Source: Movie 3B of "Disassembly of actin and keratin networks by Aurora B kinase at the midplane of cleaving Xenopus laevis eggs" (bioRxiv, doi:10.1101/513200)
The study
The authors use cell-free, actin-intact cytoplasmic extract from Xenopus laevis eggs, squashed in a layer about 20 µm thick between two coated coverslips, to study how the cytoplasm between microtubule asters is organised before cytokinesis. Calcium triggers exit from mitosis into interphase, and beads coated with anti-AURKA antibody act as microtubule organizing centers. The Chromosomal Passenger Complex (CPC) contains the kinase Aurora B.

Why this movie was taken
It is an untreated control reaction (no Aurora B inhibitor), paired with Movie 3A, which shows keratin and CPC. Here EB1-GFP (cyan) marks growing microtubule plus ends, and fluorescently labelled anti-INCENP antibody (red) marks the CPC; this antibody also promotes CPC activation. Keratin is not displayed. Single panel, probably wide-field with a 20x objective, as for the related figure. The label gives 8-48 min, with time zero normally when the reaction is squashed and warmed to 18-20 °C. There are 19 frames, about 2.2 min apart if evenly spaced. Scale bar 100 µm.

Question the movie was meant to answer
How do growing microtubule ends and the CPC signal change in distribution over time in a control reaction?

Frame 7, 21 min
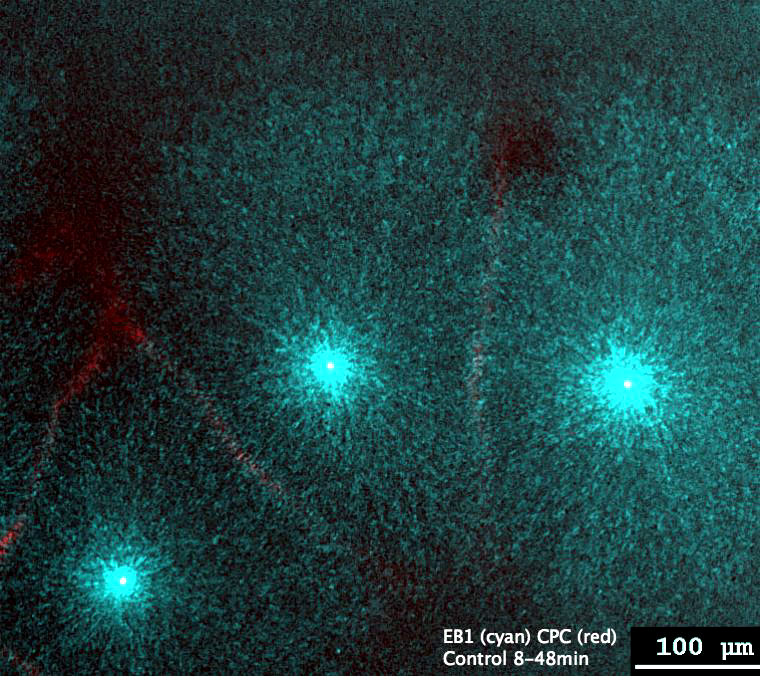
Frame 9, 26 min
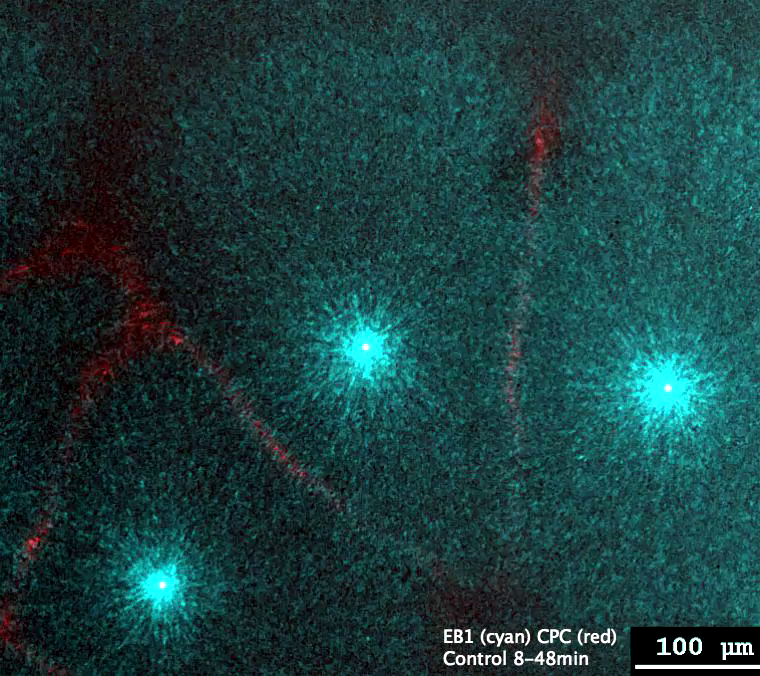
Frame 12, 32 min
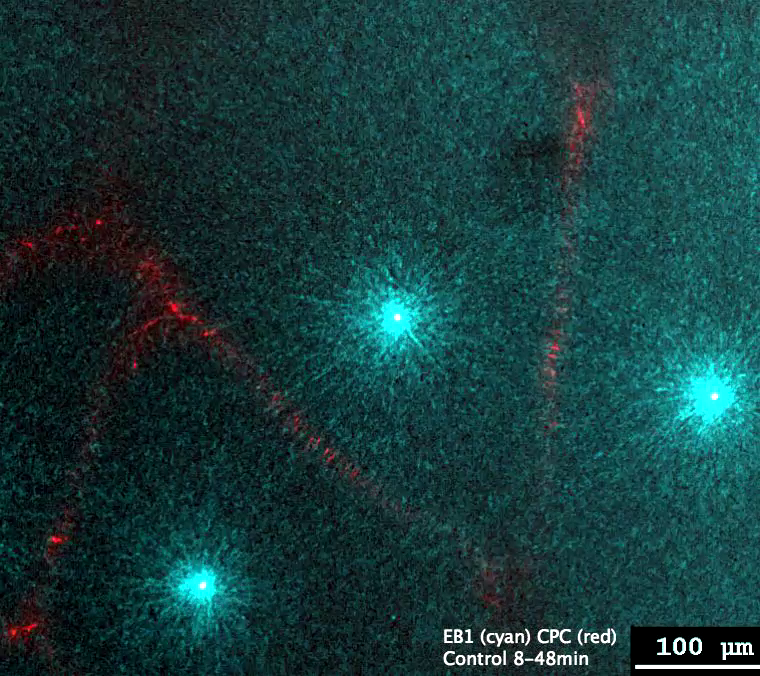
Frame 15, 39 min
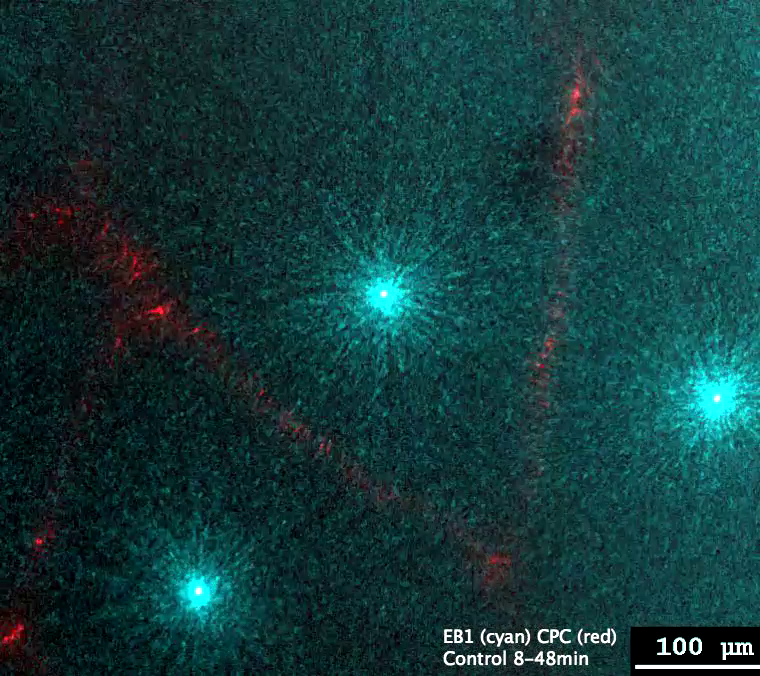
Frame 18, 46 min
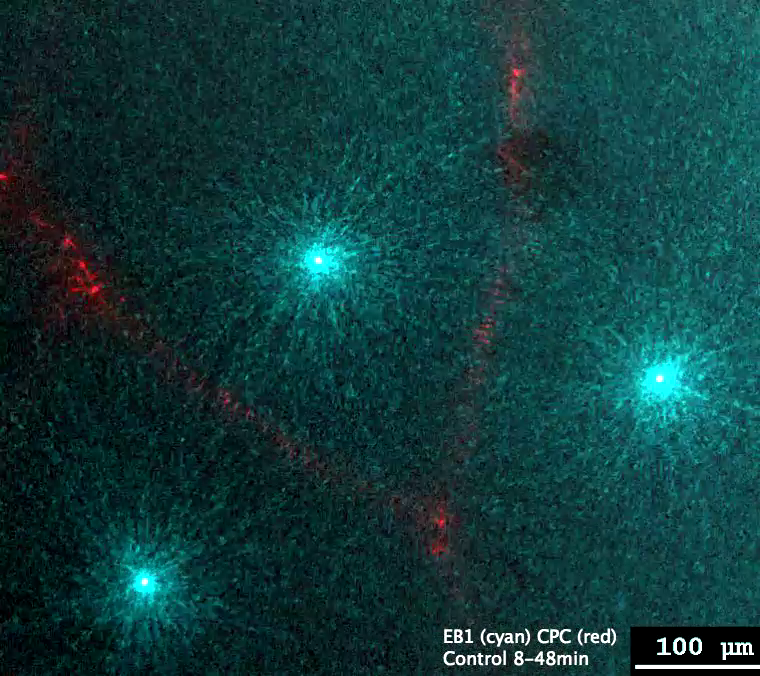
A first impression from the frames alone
CPC boundaries rotate less than the asters they separate, so the far segment drifts off the equidistant position. At 21 min the central-right line matches the perpendicular bisector of its two beads, and its far end is about equally distant from both. As the central bead moves sideways, the bead-to-bead axis tilts by roughly 15-20 degrees. Most of the line stays near its old tilt through 39 min, and by 48 min it is bent: the part near the bead axis has turned, but the far segment has not. By my rough reading of the contact sheets, that far segment is now about 205 µm from the central bead and 265 µm from the right bead. The lower-central line shows a weaker version, steeper at its left end. The earlier notes reported only the position on the bead axis, where the line does stay near the middle. If boundaries were remade continually from current aster geometry, the whole line should follow the bisector. A lag would mean the CPC zone has structural memory, for example from stable antiparallel bundles or a gelled cytoplasm, and is updated fastest where microtubules meet head on. An unseen neighbor beyond the far end or shear flow could also bend it.

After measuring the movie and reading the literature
Shear drags an aster boundary off the midline
In one movie of frog egg extract, the far part of one boundary between two microtubule asters ends about 45 micrometres from the halfway position, mainly because the surrounding cytoplasm is stretched and sheared and carries it; whether the boundary is also rebuilt through that cytoplasm is clear for only one boundary in a second field.

The pattern is real for one boundary. At 21 min the line between the central and right asters lies within about 12 µm of the perpendicular bisector of its beads. By 48 min the bead axis has tilted 16° and the beads are 293 rather than 238 µm apart. The line near the axis remains central, but 160-192 µm out it is 46 µm too close to the central bead. The far segment did not simply stay: it turned 11° the opposite way. The lower line is not a weaker copy; most of it approaches its bisector.

The favoured cause is flow. Movie 3A shows keratin in the same field, and keratin tracking recovers the beads to about 1 µm, so beads ride with the gel. That gel is stretched and sheared. The measured deformation predicts the bead-axis tilt almost exactly and turns a carried line the other way. Shear does not preserve equidistance, so a lag needs no frozen structure. This rests on one line.

Whether the boundary is also rebuilt is less certain. Carriage by flow averaged from both sides would leave the line about 30 µm farther off than it is. But carriage by the right gel alone reproduces it at 72, 120 and 168 µm from the axis; only nearer the axis does the line sit between the two gels. Other measures give a smaller excess, and far CPC features move nearly with keratin. Beyond 70 µm the segment may simply belong to the right aster's gel while a gap opens on the left.

A second field gives a mixed answer. Five boundaries were fitted in Movie 1B, and four were compared with actin flow from each side separately. One turned 14° with its bisector while the actin on either side turned by at most 2.4° the other way, which carriage does not explain. A second turned 7°, but a line swinging inside the opening gap could do that. A third is undecided. A short fourth edge turned away from its bisector, against rebuilding. Several edges sit 30-50 µm off the bisector throughout, so an offset alone never shows memory.

Seen: the lag, the shear, and one boundary turning relative to the gel. Untested: turnover, stable bundles and the mechanism. A third aster above the frame is not seen but not excluded.

The paper calls boundaries stable and uses Voronoi cells only for scoring; its figures do not plot this. Co-movement of gel and asters is already published. What remains new is modest: a boundary that departs from the midline under shear, and one that turns through the gel.

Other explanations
1) Structural memory as a held orientation: about 0.1 as the main cause. FOR: the far part lags; MB in Movie 1B does not follow. AGAINST: the far part turned away from its old angle in the direction of flow; MR turned 13.9° with its bisector. Turnover was not measured, so stable bundles are not excluded.
2) Far segment fixed to the right aster's gel, with the gap opening on the left: about 0.4, not separable from B beyond about 70 µm.
3) Line carried at the mean of the two flows: about 0.1; overshoots by 29-32 µm at 72-168 µm.
4) Instant midline tracking: refuted for the far segment.
5) Unseen third aster: about 0.15 as a contributor. No aster or Y-branch enters above by 48 min. EB1 streaks on the right flank are radial to the right bead within 6±10-14°, but the left flank deviates by up to 30±19° at the far end, so it is not excluded.
6) Unequal asters/weighted midline: static offsets are common. In Movie 1B, BR is up to 52 µm and TL up to about 40 µm off, so offset alone is not lag. It does not predict the drift from near zero.
7) Stage drift or tracing error: excluded by bead-relative coordinates and size.

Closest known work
NEAREST: PMC7759381 (Pelletier 2020, passages opened). SAME: extract, beads, keratin and F-actin co-moving with MTOCs away from an interaction zone said to remain stationary; opposite flow along interaction zones. LEFT AS NEW: boundary position against the bisector under shear, and one boundary turning more than the gel on either side.
PMC13640693 (2026 preprint, passages opened): Aurora B fluidises the midplane and the gel separates as a composite. DIFFERS: no boundary re-orientation test in the passages read.
PMC12979205 (Nature 2026, passages opened): aster interface stability and invasion, AURKA-bead asters stable. DIFFERS: invasion through nucleation, not shear lag.
Not readable: PMC5996955, PMC6639026, PMC4603933. Earlier statements on boundary movement may be there.

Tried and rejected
EB1 streak orientation: too noisy; the positive control near the bead deviates by up to 23°. Red-channel feature tracking: variable NCC (0.28-0.90); it gave less through-gel movement than carriage modelling and counts against the larger figure. My first submission said the main line moved about 30 µm through the cytoplasm and that two Movie 1B boundaries excluded carriage; withdrawn, because right-gel carriage fits three bins and only MR clearly exceeds its one-sided bounds. Threshold traces in Movie 1B were sparse by frame 30 and were replaced by straight-line fits. Keratin PIV before frame 7 has 72-185 vectors and was not used for conclusions. Interpolated material rotation is superseded by one-sided flow; MR on the right side has as few as 10 vectors. Movie 3C: one bead.

